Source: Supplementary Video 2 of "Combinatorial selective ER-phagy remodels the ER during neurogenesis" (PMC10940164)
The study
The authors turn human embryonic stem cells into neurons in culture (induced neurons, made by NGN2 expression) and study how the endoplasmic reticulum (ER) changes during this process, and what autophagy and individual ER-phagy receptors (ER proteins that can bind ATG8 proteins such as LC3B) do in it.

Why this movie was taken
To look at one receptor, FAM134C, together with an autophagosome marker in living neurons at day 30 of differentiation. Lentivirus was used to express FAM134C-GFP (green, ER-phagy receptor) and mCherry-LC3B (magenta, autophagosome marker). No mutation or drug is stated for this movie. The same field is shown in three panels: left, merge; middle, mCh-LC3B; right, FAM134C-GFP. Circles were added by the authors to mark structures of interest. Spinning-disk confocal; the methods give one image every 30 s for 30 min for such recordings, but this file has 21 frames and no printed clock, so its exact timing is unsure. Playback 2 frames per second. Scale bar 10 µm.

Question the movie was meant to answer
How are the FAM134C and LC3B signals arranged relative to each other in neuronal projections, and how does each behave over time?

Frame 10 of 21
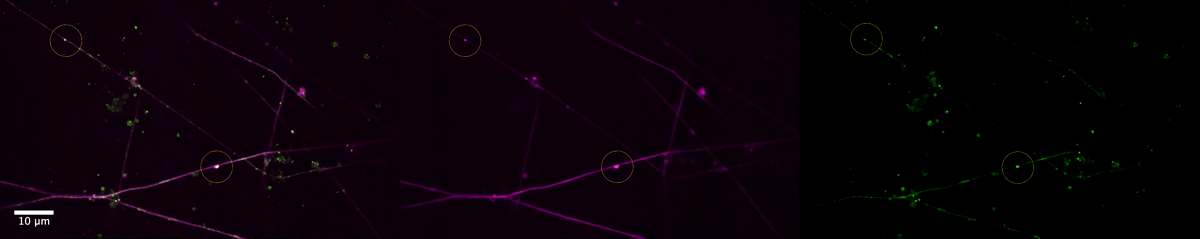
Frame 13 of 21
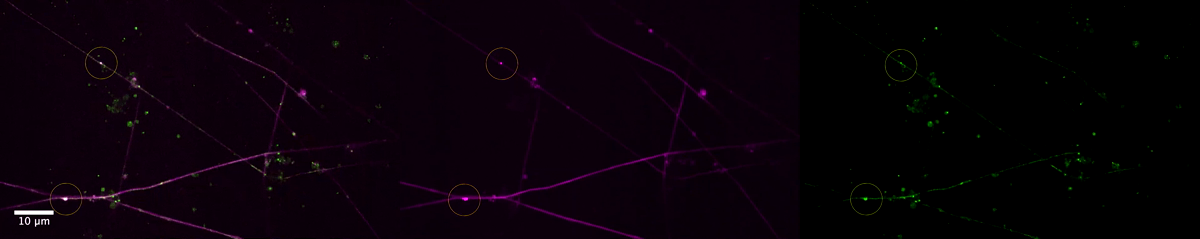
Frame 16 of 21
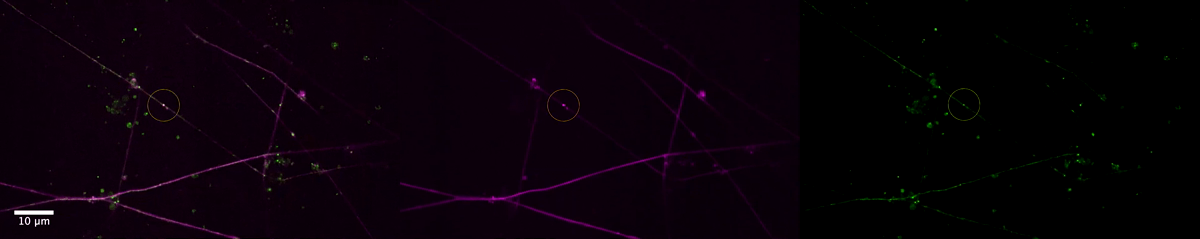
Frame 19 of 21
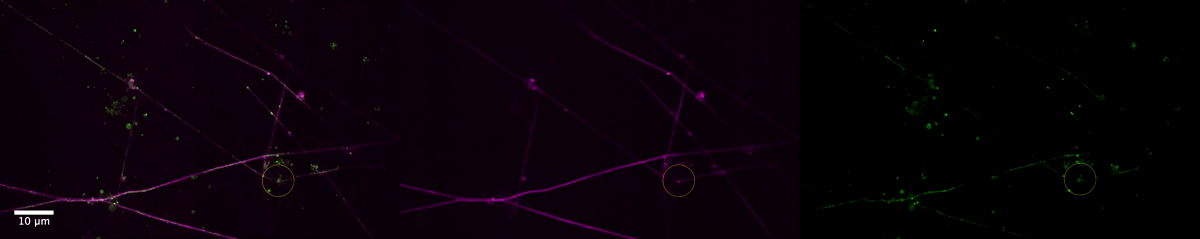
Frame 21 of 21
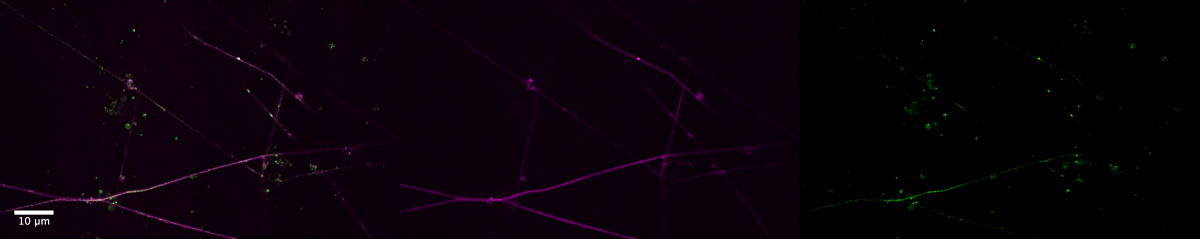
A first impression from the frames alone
Parked LC3B-positive spot loses its FAM134C-GFP within one frame after months-long stability on the movie scale, while LC3B stays. Frames: the spot is among the brightest FAM134C structures nearby from frames 1 to 17, collapses to a faint remnant in frame 18 and stays weak to the end. Neighbouring FAM134C puncta barely change, and the earlier notes record LC3B as nearly unchanged. A focus change should dim both markers and the neighbours. Established: GFP is quenched by acid more than mCherry, and an LIR-bearing ER receptor inside an autophagosome would be exposed to an acid lumen after lysosome fusion. Inference: this could be a rare single-frame view of ER-phagy cargo acidifying at a parked site in the axon, without transport to the soma. Release of an ER fragment from a persisting LC3B structure is the main alternative. It is one event.

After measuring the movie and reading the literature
ER receptor spot abruptly leaves an axon site
In one event, a still, bright spot of the ER receptor FAM134C in a human neuron's process lost about five sixths of its signal between two images while the LC3B signal there stayed, but a new receptor spot grew 7 micrometres away on the same process, so the receptor more probably moved than was switched off by acid.

This is one event, and no acid, lysosome or ER marker is in the movie, so its cause is untested.

FAM134C is an ER membrane protein that can hand pieces of ER to autophagosomes. In a living day-30 human neuron culture, one FAM134C-GFP spot sits still on a thin oblique neurite, on a patch of mCherry-LC3B. The first reader saw the green part vanish in frame 18 and suggested acid quenching after lysosome fusion.

The loss is real. After drift correction GFP averages 913 in frames 3-17 and 146 in frames 18-21; LC3B goes from 979 to 1070. It is the strongest drop among 38 static puncta, whose median frame 18/17 ratio is 0.97, and the merge panel shows it too. At 30 s per frame, as Fig. 4d implies, the spot had lasted about eight minutes. Abrupt GFP loss over steady LC3B is not unique: this is 1 of 6 such losses on neurites, though the other five are fluctuating or passing signals.

The acid explanation is weak. A new FAM134C punctum appears 7.3 um away on the same neurite and goes from 12 in frame 15 to 963 in frame 21; it is the only gain the scan found. The source paper's own ER acidity reporter is flat along a WT axon in Fig. 3h, and in motoneuron axons a tandem reporter showed hardly any acidified ER-phagy structures under basal conditions.

My best reading is that FAM134C-rich ER redistributed along the axon. Several measurements do not fit a simple transfer: the gain starts two frames before the loss, the three-site total dips to 766 in frame 18 against a usual 1257 before recovering to 1839, and LC3B also rises slightly at the new site. The parked LC3B patch is dimmer and longer along the neurite than 5 sightings of moving autophagosomes, but not wider across, so calling it a swelling is inference. A discrete fragment leaving is the nearest rival.

Neither of the two other movies opened shows the event, but both carry TEX264. The paper uses this movie only for co-trafficking. Moving bright axonal ER regions, once leaving a gap, are reported in Drosophila. What remains new is one FAM134C case in which LC3B stays behind. An acid-stable tag with an ER marker, imaged every few seconds, would decide it.

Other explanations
1. A discrete FAM134C-positive ER fragment or vesicle leaves the site quickly (about 22%; overlaps with the main reading). For: one-step loss at 30 s per frame; circled puncta cross tens of pixels per frame. Against: no departing particle seen.
2. Focus change or GFP part leaving the focal plane (about 8%). For: the three-site total dips in frame 18, and another neurite point also falls then; the spot shifts 2 px. Against: LC3B and the other puncta unchanged, and the spot stays low for four frames.
3. Acid quenching of GFP in a parked autophagosome (about 6%). For: GFP falls while mCherry stays; GFP is acid-sensitive (established); an elongated autophagosome is not excluded. Against: in the source paper's Fig. 3h the WT axon line-scan of Keima-RAMP4 is flat while the soma line shows acidic peaks, acidified ER puncta are primarily in the soma; in motoneuron axons RFP+GFP- structures were hardly detectable under basal conditions (PMC11394613); GFP rises again to 274 in frame 20; GFP appears nearby.
4. Bleaching, display or coding artefact (about 4%). Against: bleaching is gradual (panel green mean about 1.0 to 0.75); loss in two separately drawn panels.

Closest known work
Nearest: PMC5576921 (opened at passages). Live ER imaging in Drosophila axons: mostly stable bright regions, but also movement of brightly labelled regions, puncta at about 0.3 um/s, and in one mutant axon a 5-um ER length moving and opening a gap behind it. Same: axonal ER label leaves one place and gathers nearby. What is left as new: human neuron, the receptor FAM134C, and LC3B staying at the vacated site, in one event.
PMC10940164 (source, opened): co-trafficking; no parked spot losing GFP.
PMC11394613 (opened at passages): tandem RFP-GFP-KDEL in motoneuron axons, mostly not acidified. Against the acid reading.
PMC11316074 (opened at passages): FAM134B/C shape axonal ER in mice; no live receptor movement in passages read.
PMC8447607 (opened at passages): FAM134C is ER-wide and can reach lysosomes; not neurons.
PMC10247384, PMC7025499: search results only.

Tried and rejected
Fixed-position traces without registration gave many false losses from drift; replaced by registered peak-following traces. First event scan gave 12 raw hits including jitter and duplicates; the jitter-proof repeat gives 6 losses and 1 gain, and finds the visible event. A codec keyframe at frame 18 was considered: no jump in high-frequency energy, and the sharper look comes from frame 18 being the unshifted reference. Stale copying rejected: the pixel pattern changes between frames. Whole-field dimming rejected with 38 puncta. My claim of a swelling was narrowed, since LC3B is longer along the neurite but not wider across. Strict conservation of GFP was dropped (frame 18 dip, early gain). The new-site trace before frame 16 in a check had jumped to a neighbour at (280,105); redone at fixed position.

